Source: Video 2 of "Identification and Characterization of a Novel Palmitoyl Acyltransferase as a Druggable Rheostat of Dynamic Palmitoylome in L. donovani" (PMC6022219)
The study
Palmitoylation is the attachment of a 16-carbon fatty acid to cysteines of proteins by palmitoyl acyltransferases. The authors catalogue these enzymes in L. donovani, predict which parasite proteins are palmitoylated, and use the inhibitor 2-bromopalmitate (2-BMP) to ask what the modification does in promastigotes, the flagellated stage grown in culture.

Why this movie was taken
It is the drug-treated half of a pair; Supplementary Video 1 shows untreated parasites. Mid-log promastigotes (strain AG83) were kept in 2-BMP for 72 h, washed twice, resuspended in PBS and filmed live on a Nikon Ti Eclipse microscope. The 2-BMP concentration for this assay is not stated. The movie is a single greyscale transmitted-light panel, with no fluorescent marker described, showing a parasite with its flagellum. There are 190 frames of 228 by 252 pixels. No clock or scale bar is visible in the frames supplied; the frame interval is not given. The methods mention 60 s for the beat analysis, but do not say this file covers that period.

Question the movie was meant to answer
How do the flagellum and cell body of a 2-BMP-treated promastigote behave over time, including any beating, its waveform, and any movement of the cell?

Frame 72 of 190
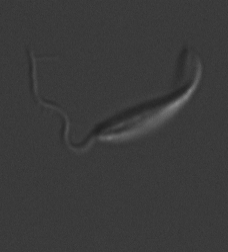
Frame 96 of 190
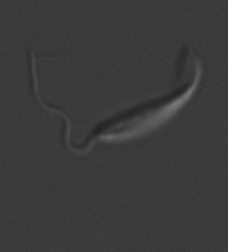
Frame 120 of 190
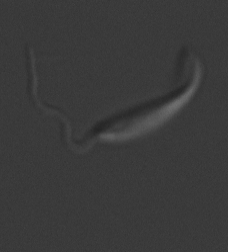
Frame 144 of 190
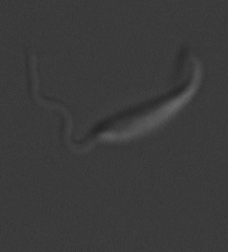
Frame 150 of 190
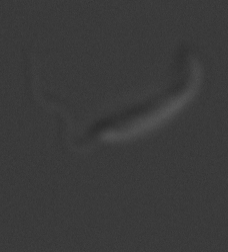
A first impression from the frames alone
The flagellum returns to nearly the same multi-bend posture after separate beating bouts. Seen: a deep U beside the body, opposing turns and a nearly straight distal stretch are present at frame 1. They return by about frames 64 and 120 and are held to about 100 and 166. The returns near 179 and 190 are partial. Known: an axoneme whose motors simply release should relax toward its intrinsic shape, and some paralysed Leishmania mutants hold static bends. Inference: a flagellum that stopped at random wave phases would not be expected to repeat this shape, so the axoneme may have built-in curvature, a phase-specific regulated arrest, or repeated contact with the glass at the same points. A remembered rest shape with several alternating bends, not a single arc, would be unusual.

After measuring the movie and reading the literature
A flagellum held near its tip repeats poses
In one filmed parasite the flagellum returns to nearly the same wavy pose between bursts of beating, but it also rests in a second pose and is confined near its outer end even while beating, so sticking to the glass is a likelier reason than a remembered rest shape.

What could not be tested comes first. There is one treated cell, no proof that its flagellum touches the glass, and no independent untreated cell. No general statement about Leishmania or 2-BMP follows.

The first reader's observation holds. In 3 of this cell's 4 long holds the flagellum rests in a deep U beside the body, opposing turns and a straight outer stretch. The best pair, frames 1-14 and 62-97, differ by about 2 px and 5 degrees. Similarity among the three holds is 0.81-0.91, against a mean of 0.57 for frames from different moving periods, although single moving pairs reach 0.92. Four holds are too few to rule out chance.

The fourth hold, frames 21-41, is a different pose, 42-48 degrees away. The flagellum therefore has no single remembered shape. The partial returns near frames 179 and 190 are looser still.

The most useful clue is where the flagellum hardly moves. In 36 of 36 frames from the four moving periods, the stretch 77-90% of the way out lies in one narrow corridor. Scatter there is 0.5-1.2 px within each period, rising to 3-6 px nearer the body. When the first pose changes to the second, the outer stretch shifts by no more than 1 px. With the base fixed on a still body and the outer part confined, a flagellum longer than the gap must fold, and can fold in only a few ways. That is inference. PBS-washed Leishmania are known to stick to glass by the flagellum (PMC11148470), and these cells were washed and filmed in PBS. The hold looks loose, because the stretch tilts and later shifts by several pixels across a focus jump. A quiet node of a three-dimensional beat is not excluded. Nor does confinement explain why beating pauses, and the similar slow approach in 2 of 2 stops seen in detail leaves room for regulated arrest.

Video_1 shows no such stops (0 of 1 movie). It is a poor control, because its body matches the treated one at 0.95 in the same orientation and at nearly the same size; no other of 24 tested rotations exceeds 0.62. I think it more likely than not the same parasite, but there is no other cell to set a null, and the internal texture did not serve as a fingerprint. The original files would settle it.

The paper shows both poses in Figure 7 but calls the flagellum mostly static, plotting base-to-tip length every 5 s. What is left as new is small: one partly confined flagellum that returns to one pose in 3 of 4 long rests. High-speed films of several free and attached cells would test the cause.

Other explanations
1. Regulated arrest at a preferred wave phase, perhaps with constraint: 17%. For: 3 of 4 long holds share a pose, and 2 of 2 approaches seen in detail look alike. Against: hold 2 is a different 20-frame rest. Calcium, cAMP and motor state untested. 
2. Built-in alternating curvature of a free axoneme: 8%. For: tight repeat of pose 1. Against: hold 2 is 42-48 deg away; the outer part is confined. Needs demembranated axonemes; not testable. 
3. Chance stop phases: 7%. Against: similarity 0.81-0.91 among three holds v a mean of 0.57. But only four holds in one cell, and the moving-frame maximum is 0.92, so this is not excluded statistically. 
4. Frame reuse or processing: 3%. Against: no identical consecutive frames; focus differs. 
DRUG EFFECT: cannot be judged from n = 1 v 1. Separately, the two movies may show the same parasite (about 75%, inferred). For: best match 0.95 at the same orientation and nearly the same scale (0.98-1.00); of 24 rotations at 15 deg steps the next best is 0.62; matching hooked rear. Against or weak: there is no third filmed cell to give a between-cell null; interior texture r = 0.80-0.83 falls only to 0.75-0.76 when slid about 4-5 px along the body, so it is mostly elongated outline-like structure and not a granule fingerprint. The match rises 0.82 to 0.95 at the end of Video_1 as focus returns, but is also 0.90-0.92 near its start, so I do not claim the clips are consecutive.

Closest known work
Nearest: PMC11148470 (opened, passages): PBS-washed L. mexicana adhere to glass, immobilising the flagellum. Same kind of preparation; left over here is only that a partly confined, still intermittently beating flagellum returns to one pose in 3 of 4 long holds of one cell. 
PMC7595685 (opened, passages): static v dynamic curvature, stalled and reversed bends at beat switches, curled paralysed mutants; no repeated pose in one cell in the passages read. 
PMC12637542 (opened, passages): interrupted beats and slow aperiodic motion in some parental cells, static curls in mutants. 
PMC6615630 (opened, passages): curled flagella in paralysed mutants. 
PMC5110981 (opened; search words gave nothing on resting shape). 
Six searches found no report of this exact recurrence; that is weak evidence of absence.

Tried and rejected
First centreline tracing hopped between the bright and dark edges; replaced by a directional filter, still poorer for the defocused hold 4. Swept-area comparison with Video_1 failed for want of contrast. Shared background between movies: no match, uninformative because featureless. Granule texture as proof of one cell: failed its misalignment test. My earlier 'two-thirds of the way out' was wrong; measured 77-90%. Beat frequency not measured: known 20-25 Hz beats alias at this frame rate.

